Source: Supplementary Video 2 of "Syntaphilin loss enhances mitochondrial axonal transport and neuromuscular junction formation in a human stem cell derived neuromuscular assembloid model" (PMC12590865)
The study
The authors fuse spinal cord organoids, made from human embryonic stem cells (line RC17), with spheroids of human primary skeletal muscle cells. The fused tissue, called a neuromuscular assembloid, is used to study how motor neuron axons and muscle fibres form neuromuscular junctions, and what the mitochondrial anchor protein syntaphilin does there.

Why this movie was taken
It is part of the basic functional description of the model. It shows one live wild-type assembloid, with no syntaphilin knockout; the caption names no drug. The green signal is a calcium readout in muscle fibres. The paper does not describe the sensor in its methods, but it acknowledges a plasmid, MHCK7-GCaMP6, so the green is probably GCaMP6, brighter when calcium rises, driven by a muscle promoter. Single panel, single colour, 459 frames. No clock or scale bar is visible in the frames seen; the frame interval, scale and age of the assembloid are not stated.

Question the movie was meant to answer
Does the calcium signal in the muscle fibres of the assembloid change over time without an applied stimulus, and if so, where and in what pattern?

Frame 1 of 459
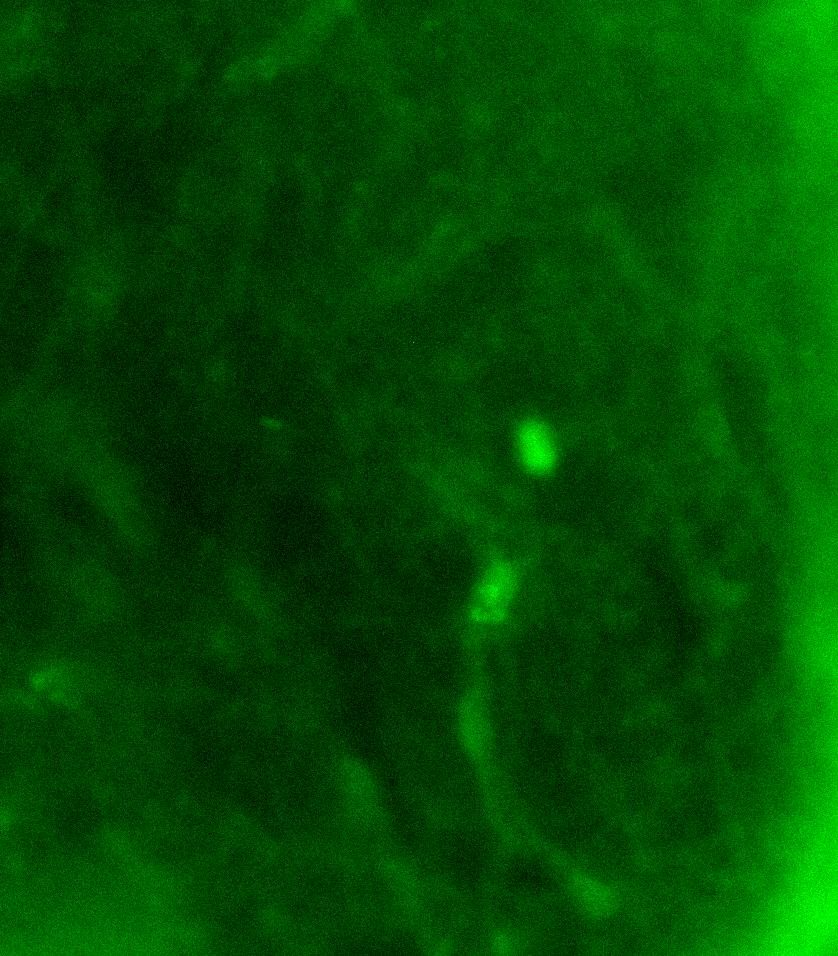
The system is a human muscle tissue that has been fused with a spinal cord organoid, so that motor axons can grow in and contact its fibres. At a working junction, acetylcholine released by the axon depolarises the fibre, the sarcoplasmic reticulum releases calcium through ryanodine receptors, troponin switches on contraction, and SERCA pumps the calcium back. Immature human myotubes can also fire or leak calcium without a nerve, so spontaneous activity alone would not prove innervation. The sensor is probably GCaMP6 under a muscle promoter, which would report cytosolic calcium within muscle cells; the movie asks whether that calcium changes unprompted, and in which fibres.

At the start most of the muscle looks quiet: long, faint fibres cross the tissue in several directions, many blurred because they lie out of focus, as in a young, poorly aligned muscle. One slender, curved fibre stands out, with a brighter, grainy swelling at one end, and near it sits a compact, very bright oval body. That body could be a rounded or dying cell holding high calcium, or simply one with much sensor. A single frame cannot separate calcium level from sensor amount or tissue thickness, which also clouds the diffuse glow along one margin, so these intensities serve only as a baseline.

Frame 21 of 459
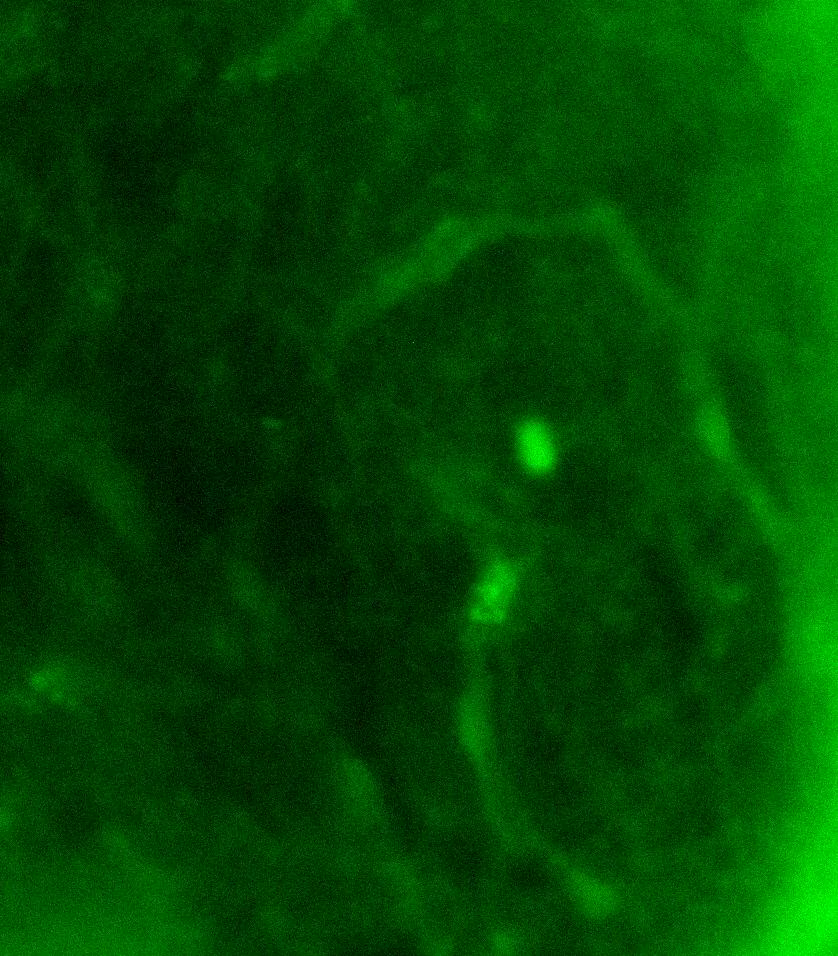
Long muscle fibres are releasing calcium into their cytosol with no stimulus mentioned, one after another. The thick fibre along the bright margin fires first, strongly, at frame 2, and with it a grainy spot near the upper margin and the upper corner. At frame 10 a second fibre lights along its whole visible course, arching over the oval body and running down toward the margin; it fires again, more weakly, at 15 and at 21, when the marginal fibre is at rest. The slender curved fibre and the oval body hold steady, so this is not a change in illumination.

The arch goes from rest at frame 20 to lit along its length at 21. Such a rise within one frame fits an action potential sweeping the membrane and opening ryanodine receptors all along it. A slower calcium wave is possible, since the frame interval is unknown and no starting point is visible. The trigger could be a motor axon or the fibre's own excitability; nerve-free human muscle bundles carrying the same kind of sensor also show spontaneous transients [PMC4337710]. The sharp bend leaves open whether this is one fibre or two coupled end to end. The fibre keeps its position, so any contraction is too small to see here.

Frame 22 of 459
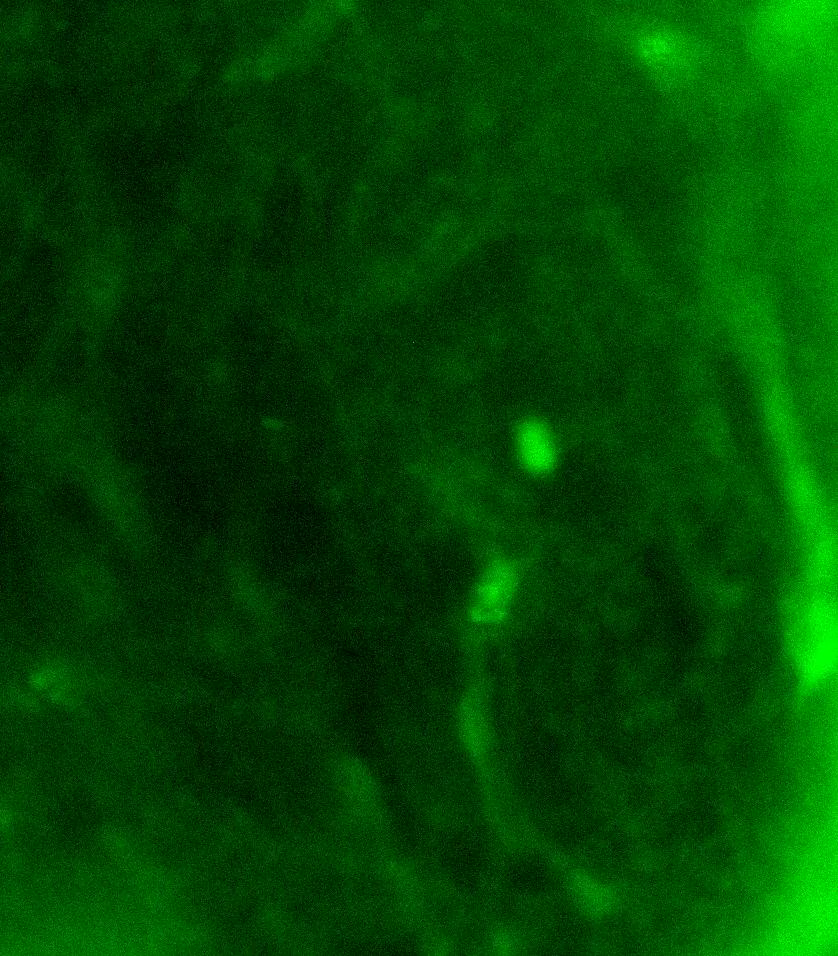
The arched fibre has already cleared its calcium, and the marginal fibre has fired in its place, for the second time since frame 2. The arch falls back to a faint trace within one frame, which suggests a brief, twitch-like transient with SERCA returning calcium to the store, and argues against a lasting leak or injury. Because GCaMP6 usually takes a few tenths of a second or more to dim, the frames are probably too far apart to show a signal travelling along a fibre.

The marginal fibre is lit along its length, most strongly toward its lower end. The fading arch still lies beside it across a dark gap, so these are two cells and not one that moved. The grainy spot near the upper margin lights up in the same frame, as it did at frame 2, and a dim, out-of-focus band leads up to it from the marginal fibre. One long or forked fibre partly out of focus, tightly coupled fibres or a shared motor axon could explain this. Both arms of the arch dimmed together, as expected of one fibre or a tightly coupled pair.

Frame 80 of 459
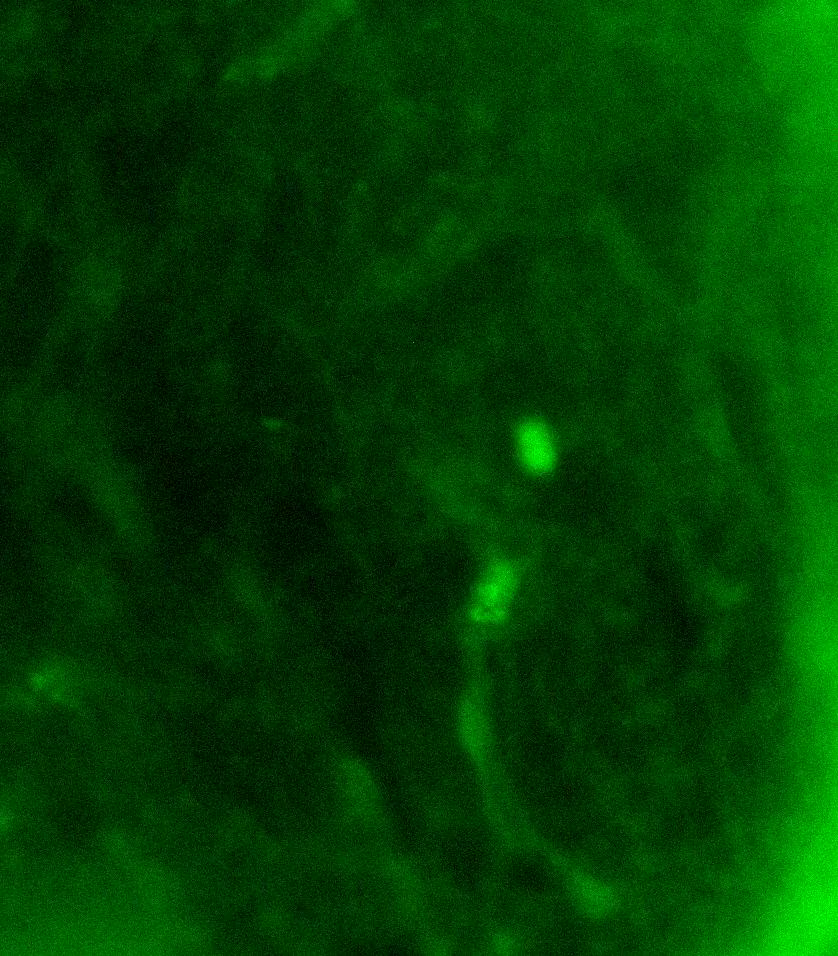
The muscle fibres fire repeatedly and return to rest, and not all on the same schedule. The arched fibre releases calcium along its length at frames 32, 45, 48, 57, 61, 65, 69 and 73, most strongly at 45, 48 and 69, and clears each time, so its store refills and the cell stays excitable. The marginal fibre fires four times after frame 22, at 32, 43, 56 and 68, some 11 to 13 frames apart, and is at rest between. Only at 32 do the two peak together, and the arch's strongest releases come while the marginal fibre is quiet, so they are not locked to each other.

The grainy spot near the upper margin and the upper corner follow the marginal fibre at all four events, in strength as well as timing. This favours one long or forked fibre, or tightly coupled fibres, over chance; a common motor axon remains possible.

At frame 51 a fan of thin strands beside the grainy swelling brightens for a single frame, a third active group. At 71 the slender curved fibre shows a small, one-frame rise in its swelling and upper half, so it too is excitable. The oval body stays steady, so its brightness probably reflects sensor load or lasting high calcium.

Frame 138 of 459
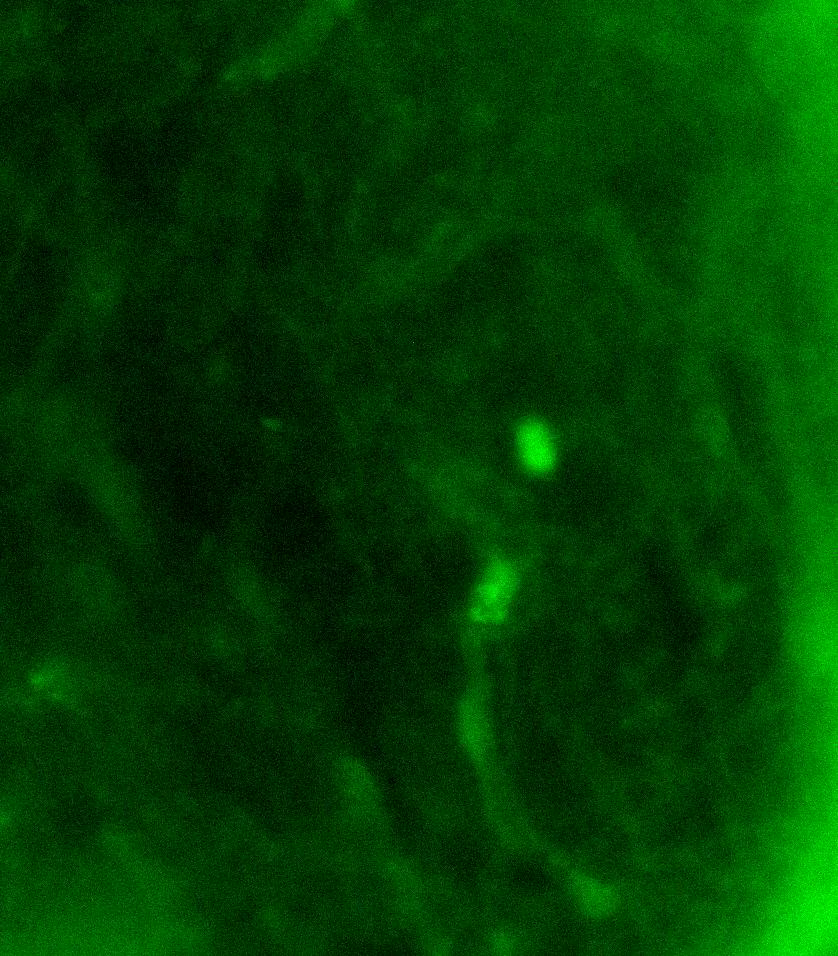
The two muscle units keep firing on separate schedules, and the arched fibre now releases calcium more often. It fires thirteen times between frames 81 and 132, and from 116 to 128 about every third frame, clearing to near baseline between releases. The lit frames at 119 and 128 are therefore separate brief events, with others at 122 and 125, and not one prolonged release. The strongest, at 122, shows no sign of a store running down.

The marginal fibre fires seven times, most strongly at 92, when the arch is also lit. At 109 it holds raised calcium while the arch is dark, and the arch follows at 110; at 98, 131 and 136 it fires alone. The spot near the upper margin brightens with it every time, in proportion, as one long or tightly coupled unit would.

The arch's calcium also reaches a faint far limb descending beyond the oval body, so the active cell, or coupled chain, is longer than it first seemed. A dark hole in its swelling is probably a myonucleus excluding the sensor. By 138 both units are at baseline. The oval body stays steady, and no contraction is evident.

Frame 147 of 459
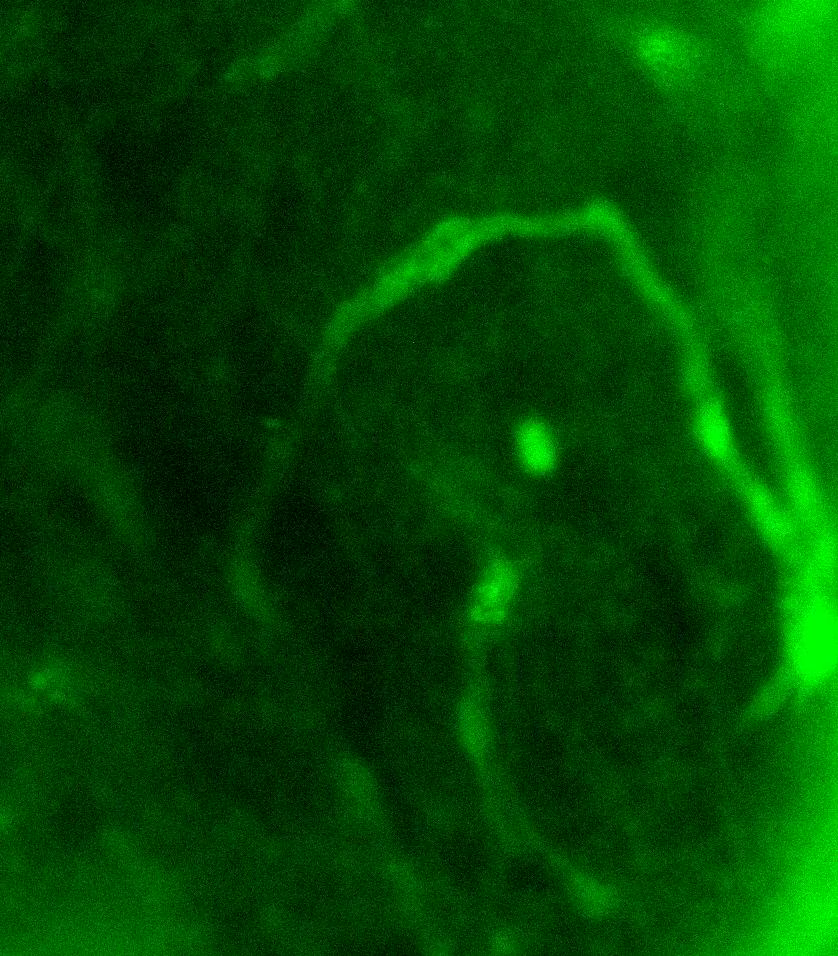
The arched fibre fires three more times, and the last time the marginal fibre joins it. At frame 139 the arch's calcium rises modestly and is gone by 140. At 145 it rises much more strongly, into the faint far limb as well, clears by 146, and rises more strongly still at 147. The weaker signal could be a smaller release or a transient caught while rising or decaying; the stronger ones could be summed release from short bursts of action potentials. Full clearance at 146 shows that 145 and 147 are separate releases, and that an event can begin and end within one frame.

The marginal fibre is dark at 145 and 146 and lit at 147, with the spot near the upper margin lighting alongside it again, so these two still behave as a linked unit. The arch and marginal fibre converge at the tissue margin, where their overlapping signals probably add. Yet the arch fires without its neighbour at 139 and 145, so any coupling there is not obligatory. Shared bursting input, weak coupling or chance could explain the overlap.

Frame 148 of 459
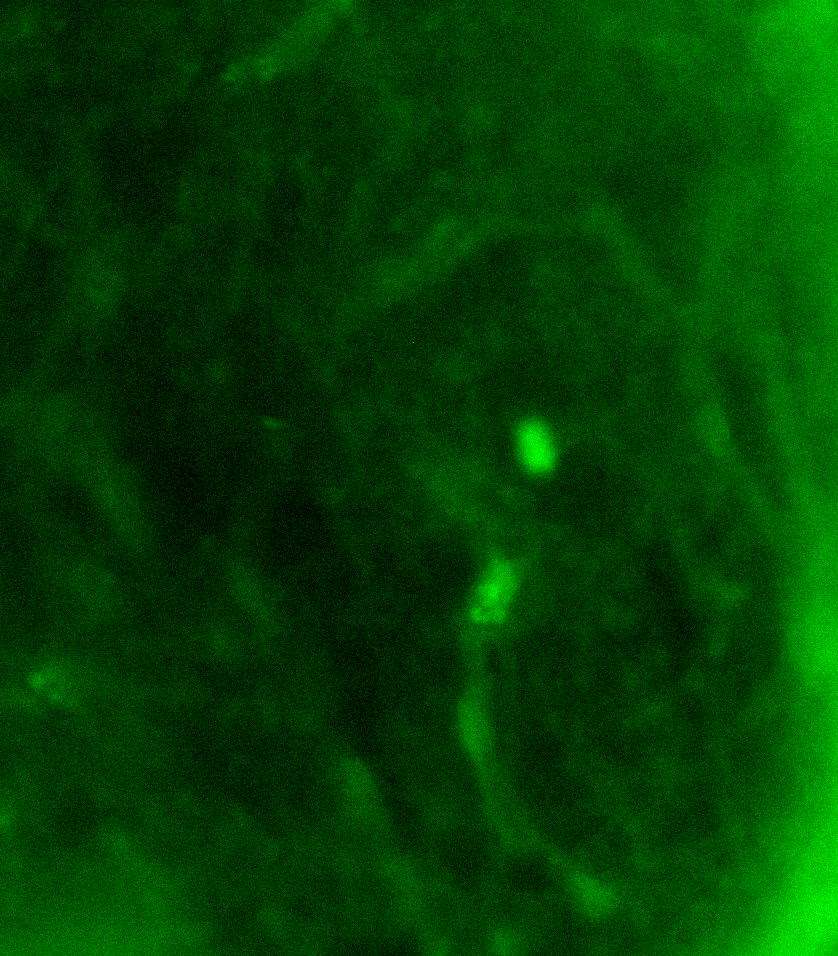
Both active muscle units have returned their calcium to near baseline within one frame. The arch, its far limb, the marginal fibre and the spot near the upper margin all go dark together, along with the hooked end where the two fibres converge. SERCA pumping calcium back into the store is the likely cause. Loss of focus or light is unlikely, because the oval body and slender curved fibre stay bright.

The arch had already cleared once at 146, so its release at 147 was a fresh event that lasted one frame, as was the marginal fibre's. Their joint darkness at 148 is what two brief transients caught in the same frame would leave, so it says little about a shared burst ending or about coupling between them. The fibres' faint outlines keep their place, so no clear relaxation from a contraction is visible.

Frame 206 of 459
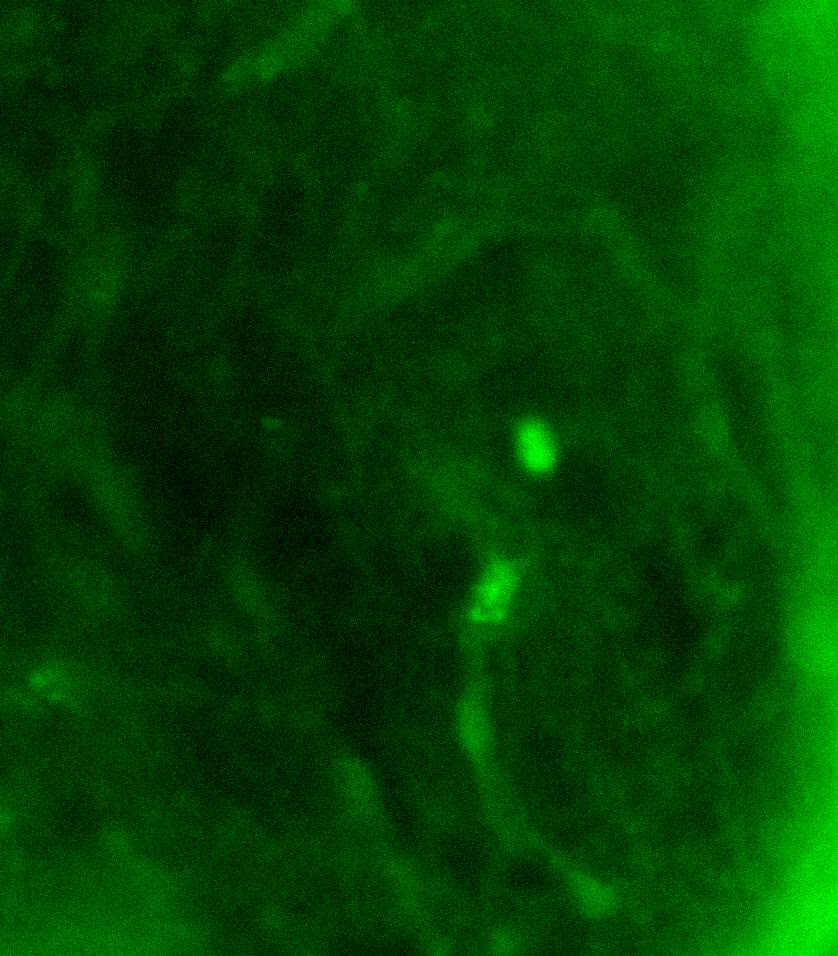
A third muscle unit fires strongly: at frame 187 the slender curved fibre raises calcium in its grainy swelling and upper half, and is almost back to its usual level by 188. Smaller rises at 170 and 182 take the same stretch. It probably combines a high resting signal with rare release. Its lower end does not change, so the release may be local, or the fibre may be two cells joined end to end with only one active. The nearby oval body stays constant, which argues against a lighting or focus artefact.

The arch meanwhile fires nineteen times in 58 frames, mostly two to four frames apart, more often than before and with some of its largest releases, at 155, 173 and 198; its far limb and the hooked end at the tissue margin light with it. The marginal fibre fires only around 172 to 173, 186, 195 and 203, and most arch releases come without it, as at 158. The slender fibre's event at 187 follows by one frame a joint release of the other two at 186, but its smaller rises at 170 and 182 do not, too little to infer a shared motor axon.

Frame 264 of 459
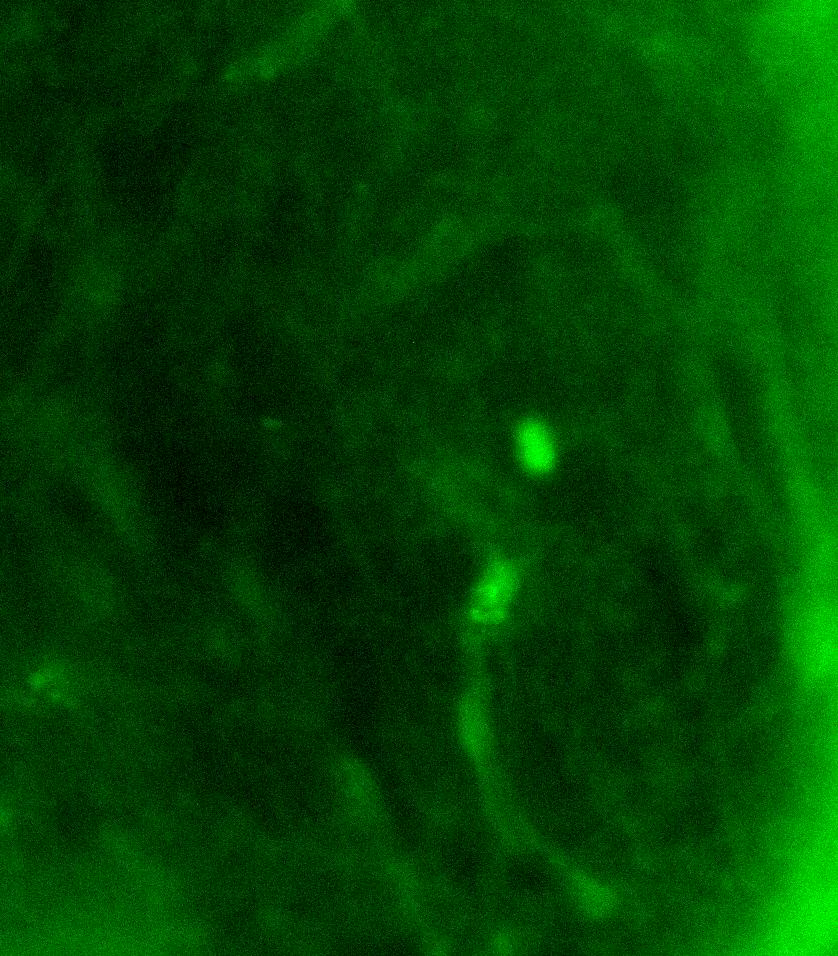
Both main muscle units stay active throughout, the arched fibre firing about every third frame. It releases calcium nineteen times between frames 208 and 262, usually clearing to near baseline before the next, so it has no long quiet spell. The marginal fibre fires nine times, at 213, 218, 227, 231, 235, 246, 254, 261 and 263, most strongly at 227.

Sometimes the two fire together, as at 231 and 235, and sometimes apart. At 245 the arch is strongly lit and the marginal fibre dark; one frame later they have swapped. At 254 the marginal fibre rises as the arch falls. At 263 it is bright while the arch, lit at 262, is dark, and by 264 it is only weakly raised. Each can therefore be active without the other, which argues against obligatory coupling where they converge. Separate motor axons, partly shared bursting input, or each fibre's own excitability would all fit.

The spot near the upper margin follows the marginal fibre throughout, in strength as well as timing, which makes one continuous or tightly coupled unit more likely, though a common axon remains possible. The slender fibre stays at its usual level.

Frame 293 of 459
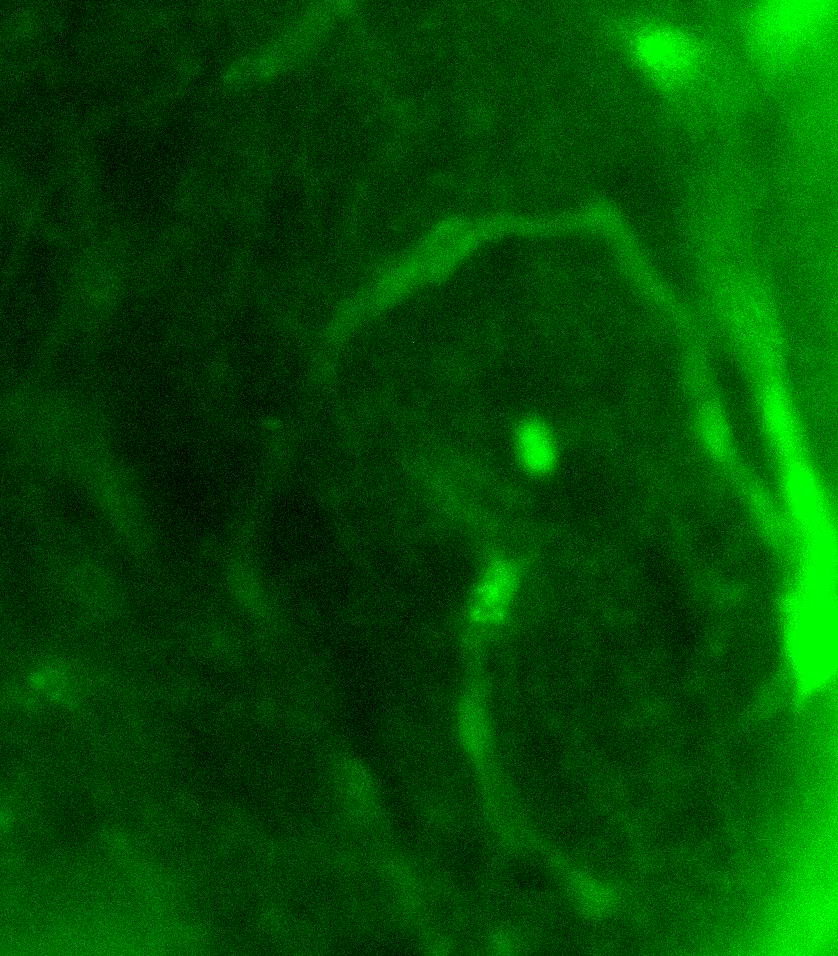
The arched fibre falls into firing on every second frame, and the marginal fibre makes its strongest release so far. From frame 273 to 287 the arch lights eight times in a row on alternate frames and is nearly dark on those between, so the bright states at 279 and 283 are separate releases. Its peak does not fade along the run. At 288 and 289 it is dimmer but not cleared; since this fibre usually clears within one frame, that lingering signal probably means small further release. It is dark at 290 and 292 and lit at 291 and 293. The steady alternation could be a regular rhythm, or a faster one caught at this sampling.

The marginal fibre fires at 265, 270, 274, 276 and 281, often without matching the arch, then is very bright for two frames, 292 and 293, as sustained or repeated firing would make it. The spot near the upper margin rises with it, and a diffuse band joins the two, forking toward the upper corner, which favours one long or forked unit dipping out of focus. Separate nerve inputs and intrinsic firing both remain possible. The slender fibre stays steady, and no shortening is evident.

